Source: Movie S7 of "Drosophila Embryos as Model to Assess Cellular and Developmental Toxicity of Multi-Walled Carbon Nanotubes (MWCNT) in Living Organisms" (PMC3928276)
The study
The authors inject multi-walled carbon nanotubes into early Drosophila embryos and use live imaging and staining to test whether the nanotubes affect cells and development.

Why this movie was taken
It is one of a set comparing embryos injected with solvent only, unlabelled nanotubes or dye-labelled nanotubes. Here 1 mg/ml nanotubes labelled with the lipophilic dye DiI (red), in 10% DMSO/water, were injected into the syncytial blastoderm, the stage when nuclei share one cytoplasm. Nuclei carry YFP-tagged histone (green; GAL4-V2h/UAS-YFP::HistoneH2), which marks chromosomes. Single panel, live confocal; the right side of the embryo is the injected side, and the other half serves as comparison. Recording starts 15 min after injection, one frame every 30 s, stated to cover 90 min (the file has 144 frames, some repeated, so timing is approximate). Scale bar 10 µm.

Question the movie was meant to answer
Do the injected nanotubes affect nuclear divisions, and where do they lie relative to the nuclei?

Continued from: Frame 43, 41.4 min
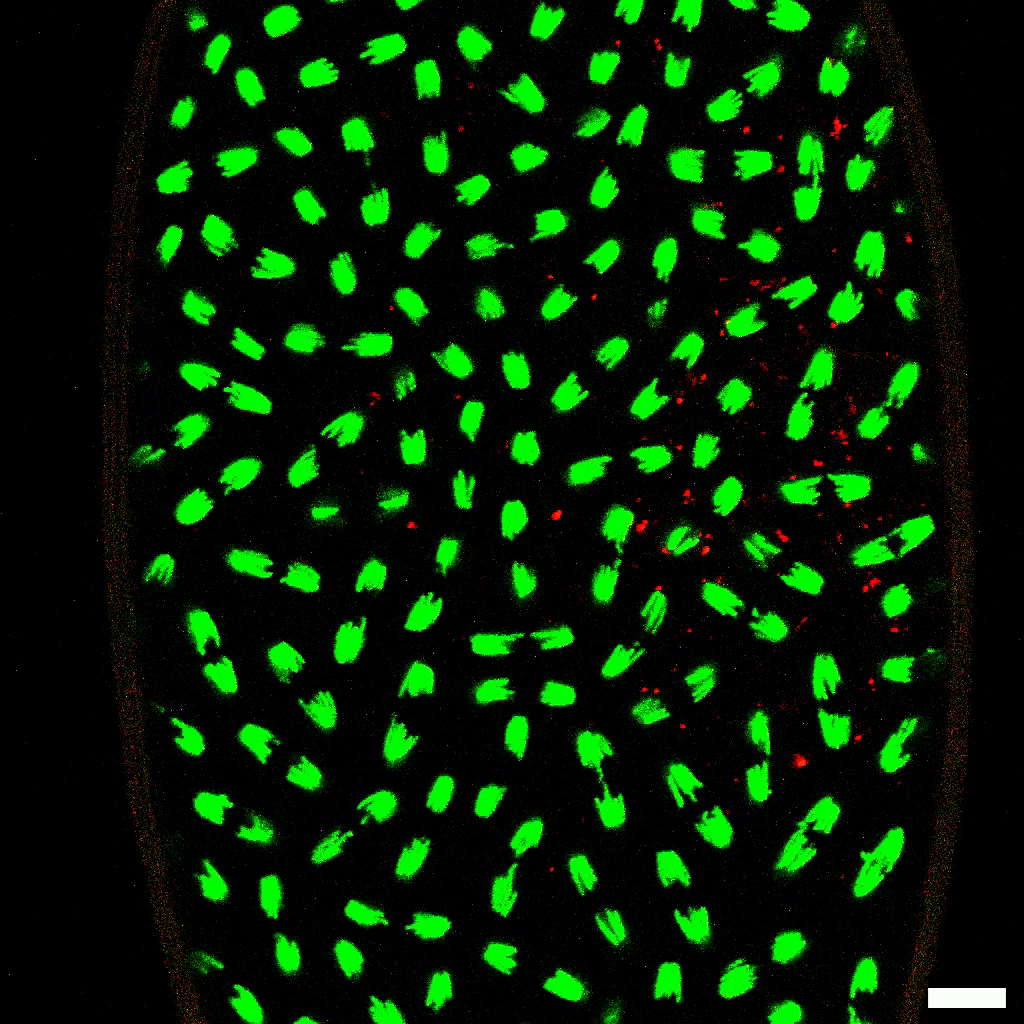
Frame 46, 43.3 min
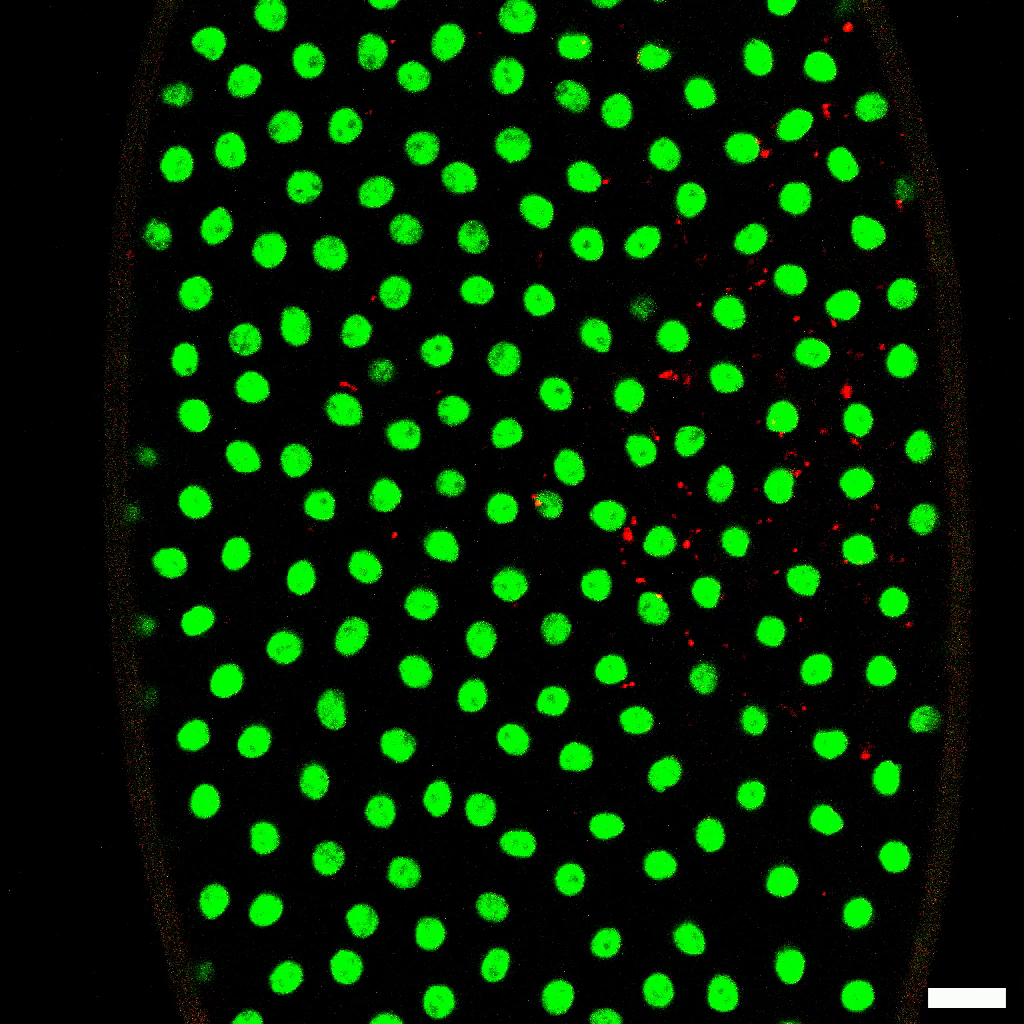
The nuclei have completed this mitosis and are starting interphase. Within about half a minute, trailing chromosome arms drew into compact ovals with short tails. These rounded up, and at about 4.5 µm across many nuclei now show a small dark pocket or mottling, probably as reassembled envelopes import protein and chromatin loosens.

The threads between sisters, including the one beside a clump, are gone with no visible bridges or fragments left. The joined figure near the injected margin also separated, so these were probably late-resolving arms. Chromatin loosening is most advanced toward one end on the uninjected side, while many injected-side nuclei remain solid and bright. This roughly extends the anaphase lag; a wave or mild regional delay both still fit.

A few specks overlap nuclei, and one clump abuts a dim nucleus that has come back into focus. Other nuclei away from large clumps are equally dim, making depth likelier than damage, and the overlaps still cannot prove entry. Most clumps remain between nuclei.

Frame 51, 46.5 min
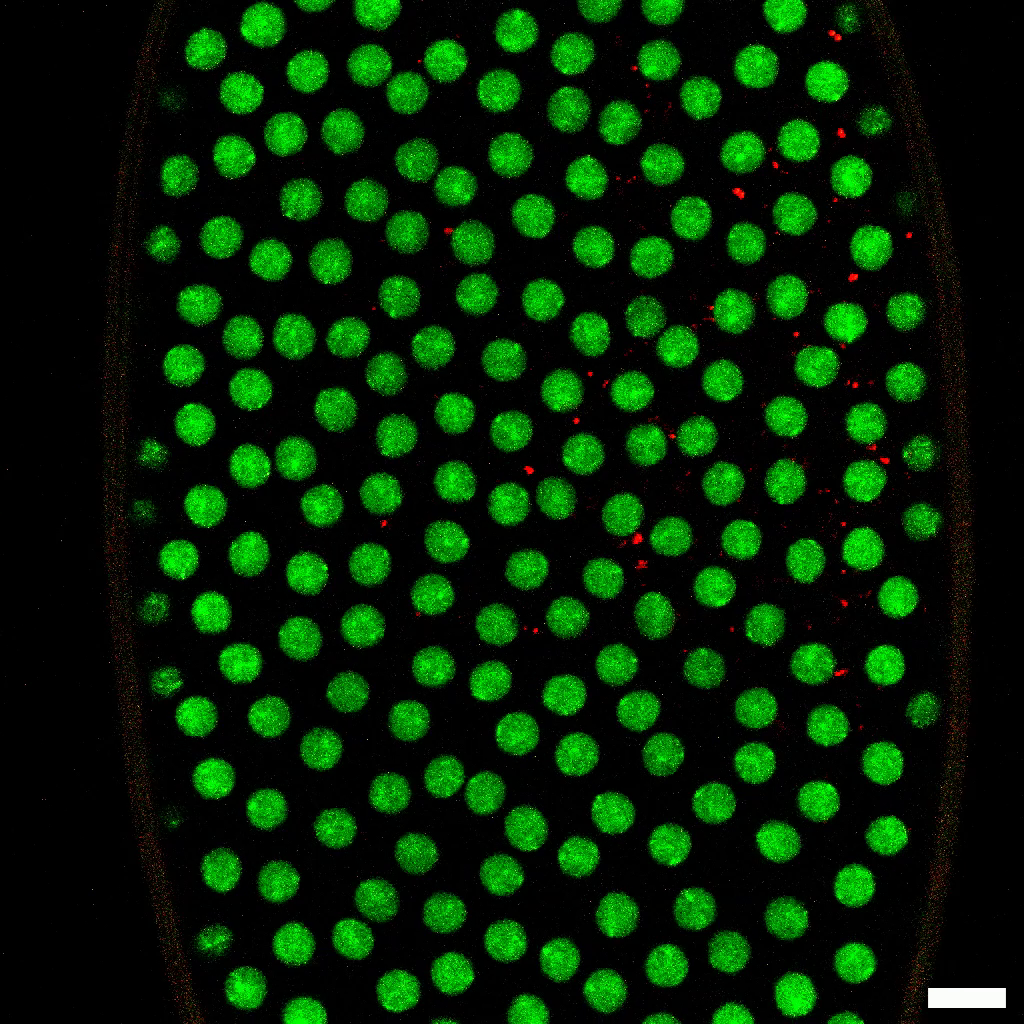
The daughter nuclei have rebuilt themselves for the next interphase, probably already replicating DNA. Chromatin-poor pockets opened in nearly every nucleus, broke into mottling and filled in within about two minutes as the nuclei rounded and widened from about 4.5 to 5.5 µm, nearly doubling in volume. Dimmer, more even histone-YFP fits chromatin spreading through an envelope that swells by protein import, as after the previous division.

Recoil also recurs: nuclei toward one end drifted about 3–4 µm toward mid-embryo, while the other end moved less.

Decondensation ran late on the injected side, but those nuclei have almost caught up. The remaining slightly brighter nuclei lie along both margins, so any delay was brief and did not prevent mitotic exit. The dim nucleus that abutted a clump now looks round and ordinary, supporting depth over damage. The specks that overlapped nuclei are mostly gone, so stable entrapment looks unlikely; the remaining clumps lie mainly between nuclei.

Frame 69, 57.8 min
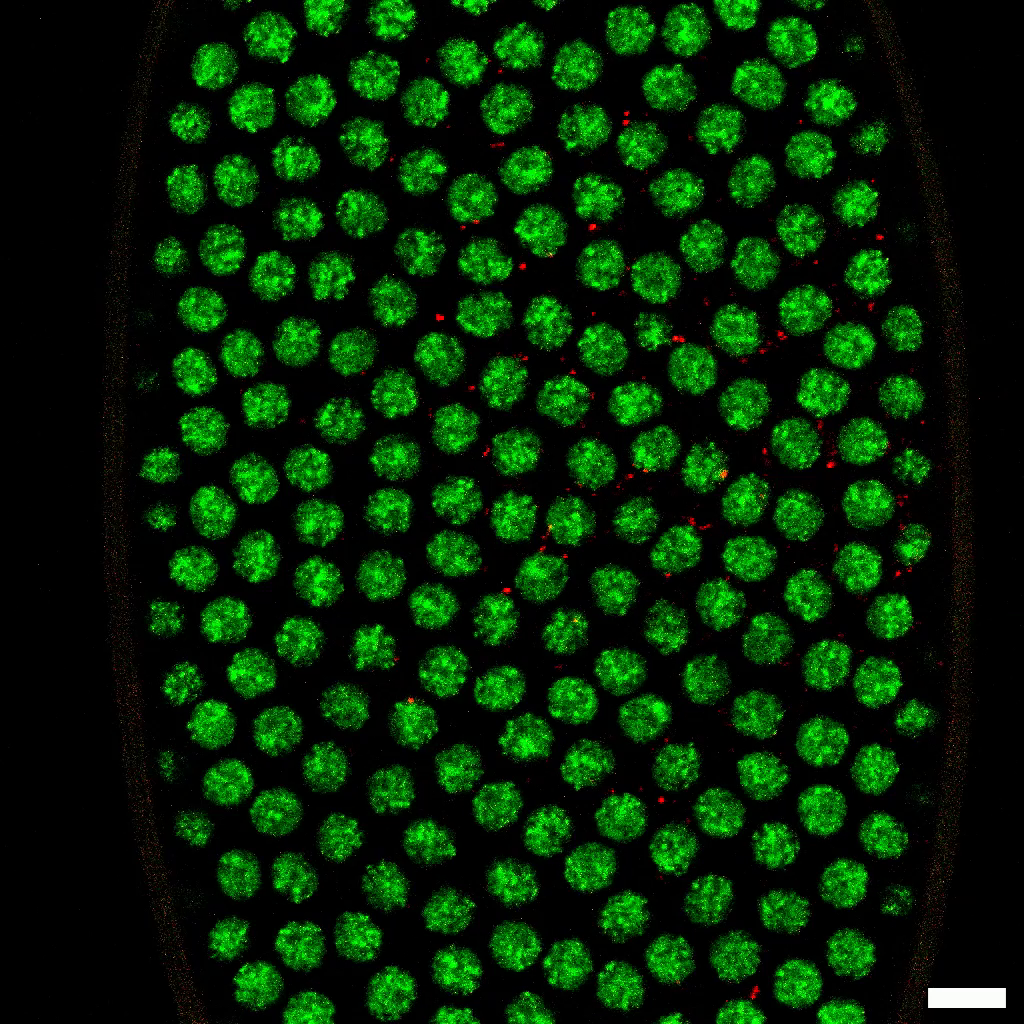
The nuclei finished interphase and are now in prophase, condensing chromosomes for another division. Until about 53 min they widened from roughly 5.5 to 6 µm with nearly even histone-YFP, as import and probably replication continued. Patches appeared by 54 min and have sharpened into coarse threads and clumps, presumably as Cdk1 activity and condensin loading rise. No plates have formed about 11 min after the last anaphase, counting distinct images at the stated 30 s; the previous cycle reached plates in about 9.5. This fits the known lengthening of cycles 11–13, as Cdk1 activity declines, S phase lengthens and the replication checkpoint delays mitotic entry (PMC5963817).

Condensation shows no clear lag on the injected side. One dim nucleus there condensed slightly early and now looks smaller than its neighbours, with a clump beside it. It was dim before that clump arrived, so sinking or tilted depth is likelier than damage, though nuclear loss remains possible. A few more specks touch or overlap nuclei than before, but entry still cannot be shown; nearly all remain between nuclei.

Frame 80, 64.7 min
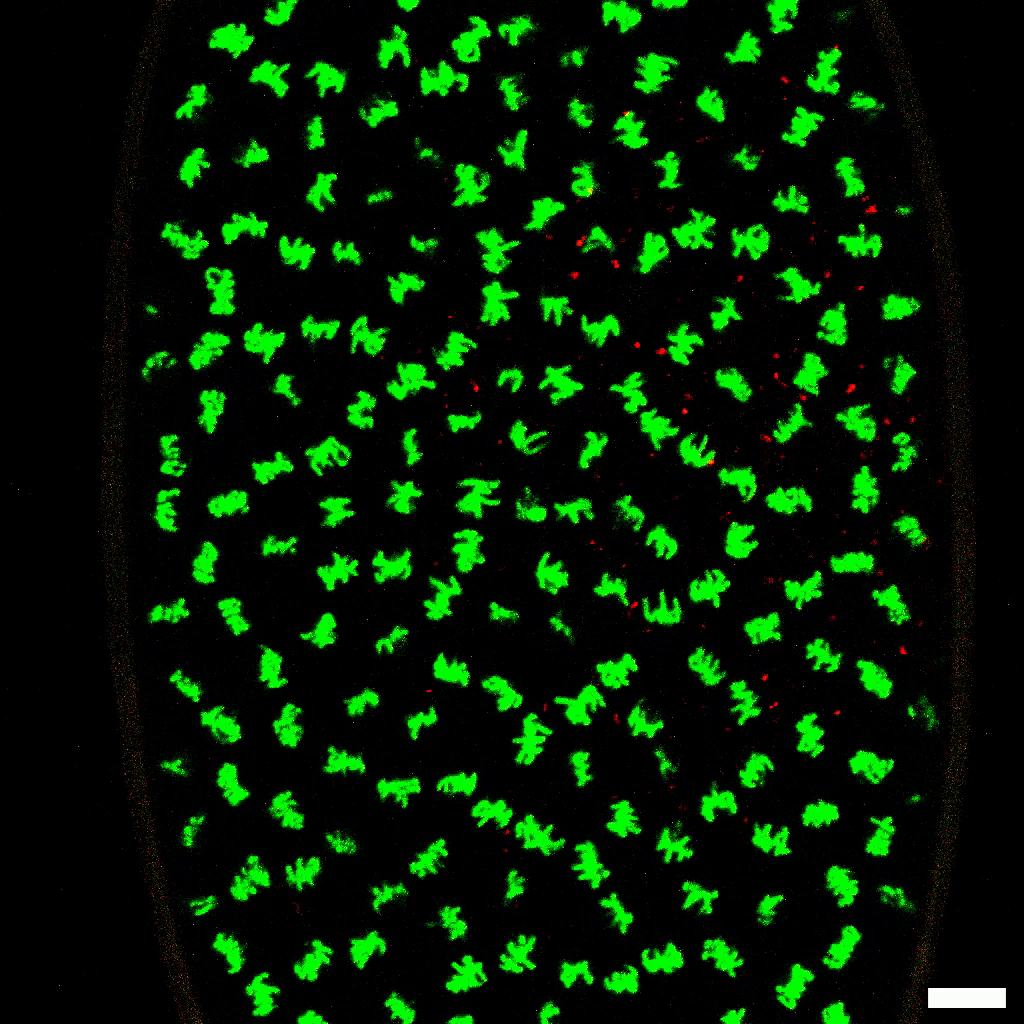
The nuclei have finished prophase and now hold their chromosomes at ragged metaphase plates, with arms still projecting. Coarse threads sharpened until about 60 min; then nuclei near the midline collapsed into compact clusters, first toward one end and within about a minute along much of the midline, presumably as the envelopes opened to spindle microtubules. This transition spread outward to both margins by about 64 min, a clear mitotic wave probably carried by Cdk1 activation.

The margins lag about equally, although only one is rich in nanotubes, and nuclei among clumps on the central side align early. This strengthens the wave explanation for the earlier lag and argues against a nanotube-specific delay. Counting distinct images at 30 s each, plates came about 16–17 min after the previous ones, against about 12 for the cycle before, fitting late-cycle slowing. The companion solvent-only embryo, counted in the same way, took about 13 and then 20 min, so nanotubes did not prolong these cycles here.

Some small, dim figures lie far from clumps, so tilt or depth is likelier than damage; the dim prophase nucleus cannot be followed reliably. Clumps remain mainly between plates, with a few touching chromosomes. Central plates have held for two to three labelled minutes without visible sister separation, so segregation remains untested.

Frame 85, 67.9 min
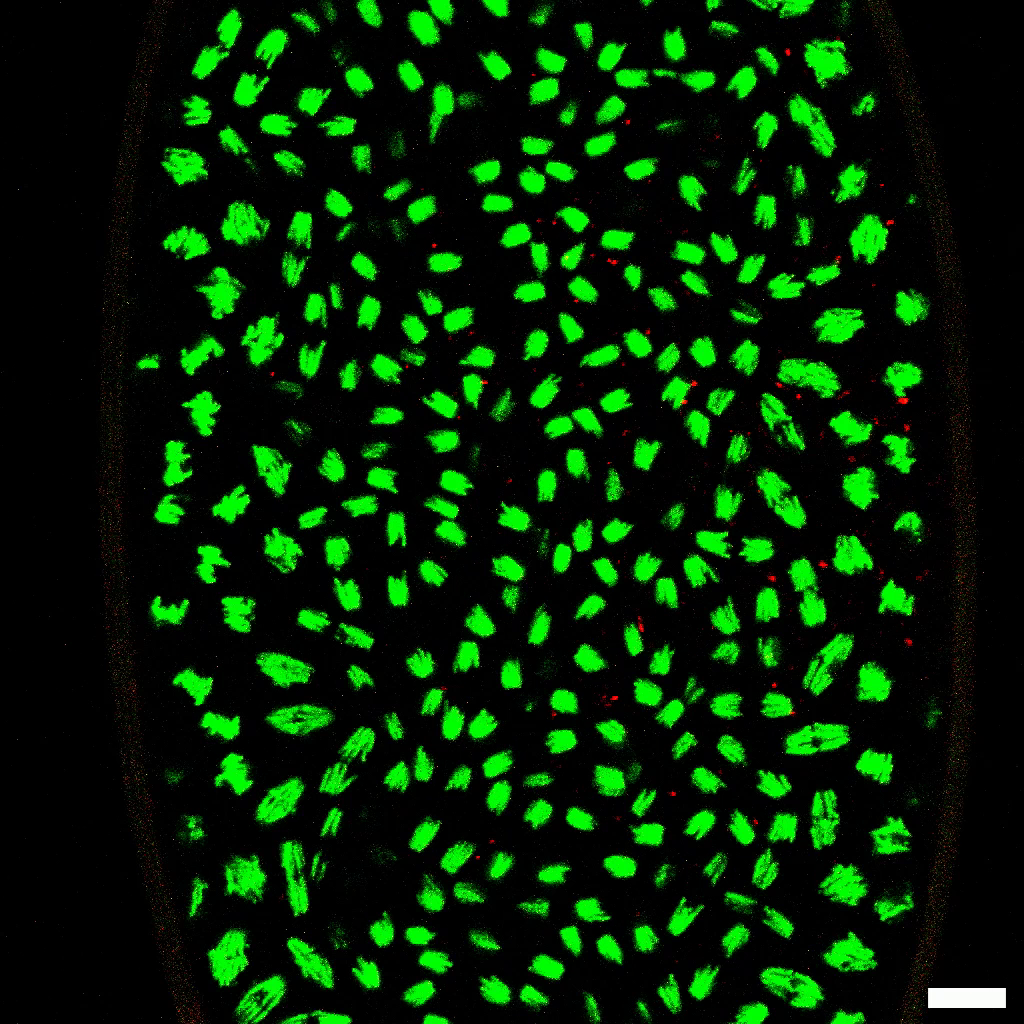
The nuclei have entered anaphase in a wave running from mid-embryo toward both margins. Central plates began to split by about 65.3 min, and sisters were clearly apart within about two minutes; their chromosomes are now compact, with short trailing arms. Farther out, arms still span the spindles, and the outermost nuclei are barely splitting or still hold plates. The graded order fits APC/C activation following the earlier Cdk1 wave, with each nucleus separating quickly once triggered.

Several uninjected-margin nuclei remain at metaphase, while many at the injected margin have begun to split. The previous anaphase lagged most on the injected side, so this reversal further weakens a nanotube-specific delay. A plate overlapped at its edge by a clump also appears to have parted, as did small, dim central figures, supporting depth over damage.

Most clumps remain between chromosome sets. A faint chromatin link joins one pair, with no clump touching it; telophase should show whether it resolves.

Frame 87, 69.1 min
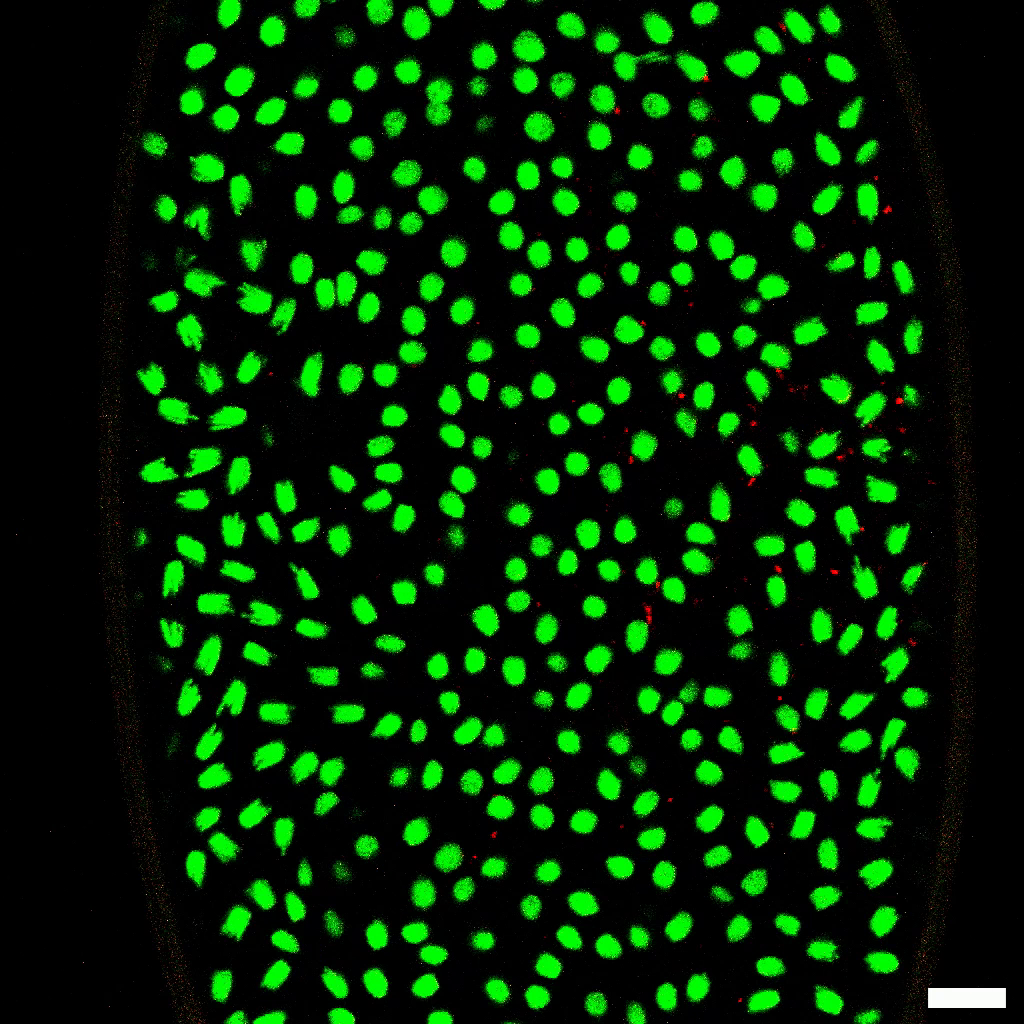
The mitotic wave has carried the central nuclei into telophase while both margins finish anaphase. Over about a minute, central chromosome sets drew in their arms and became smooth ovals or discs about 3.5 µm across. A few toward one end already look larger and mottled, suggesting envelopes are reforming as Cdk1 activity falls. At the uninjected margin, the last plates stretched and parted within the same minute, and many daughters still trail arms. Injected-margin daughters are slightly more compact, so dense nanotubes still bring no delay.

The faint link noted earlier has not resolved: thin histone-YFP strands still join that pair while its neighbours round up, making a true chromatin bridge likely, perhaps from tangled or incompletely replicated DNA. A clump now lies by one daughter, but the link came first, so causation is unsupported. Wisps between some marginal sisters may simply be late-retracting arms.

Nuclei touching clumps round normally. A gap opened on the uninjected side where dim figures had lain; they probably left the optical plane, though nuclear loss cannot be excluded.

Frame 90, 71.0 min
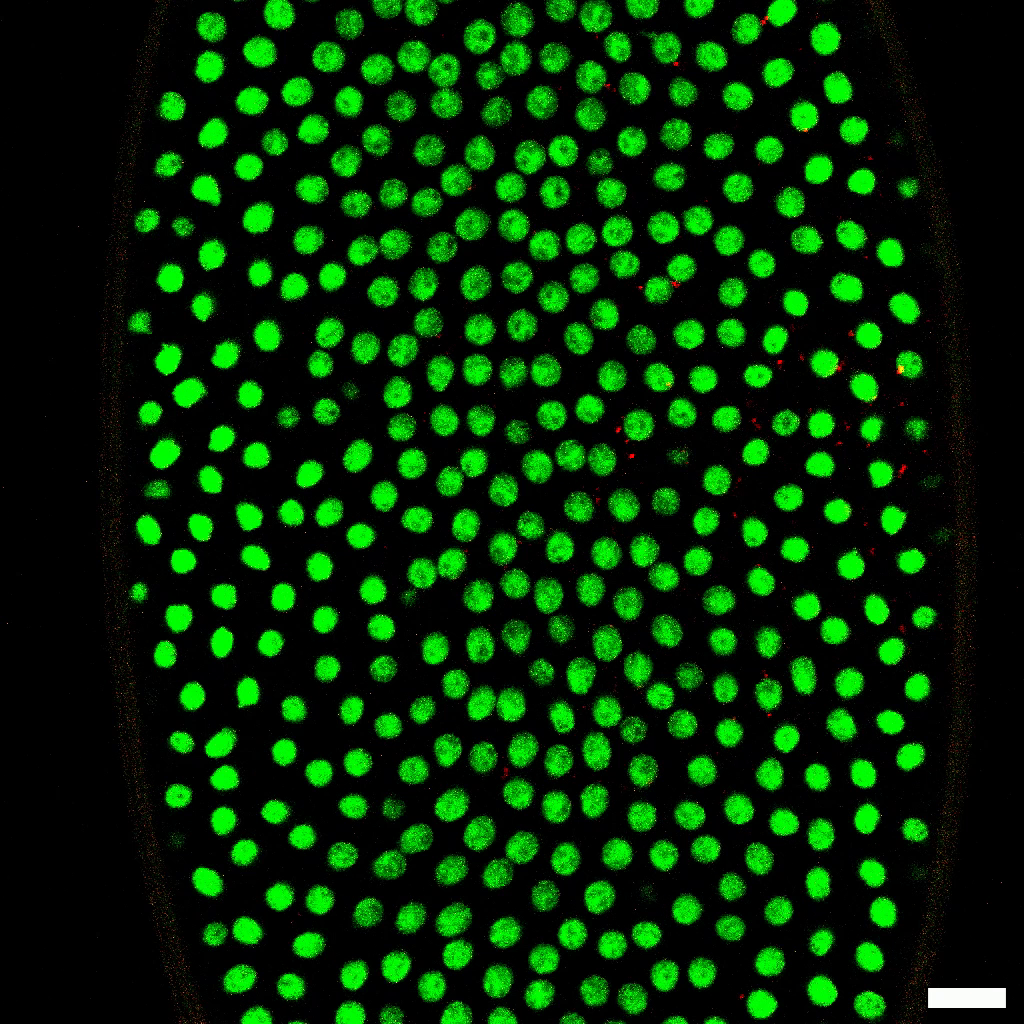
The mitotic wave has brought the central nuclei into early interphase, while both margins are only now finishing telophase. Central ovals became round, mottled nuclei about 4 µm across, many with chromatin-poor pockets and dimmer histone-YFP, as expected when reformed envelopes import protein and chromatin loosens. Marginal daughters have pulled in nearly all their arms but remain compact and bright. Both margins lag similarly, and one nucleus among the injected-side clumps has already opened a pocket ahead of its neighbours, so nanotubes still cause no evident delay in mitotic exit.

The strands joining the one bridged pair have shrunk to a short wisp beside one daughter. The bridge has probably broken or resolved, though its remainder could lie out of focus; both daughters look ordinary.

Nuclei have refilled most of the gap on the uninjected side, some still dim. Dim figures there probably sank and resurfaced, although neighbours spreading in could also contribute. One clump now overlaps an injected-margin nucleus it previously neighboured, without proving entry; most still lie between nuclei.

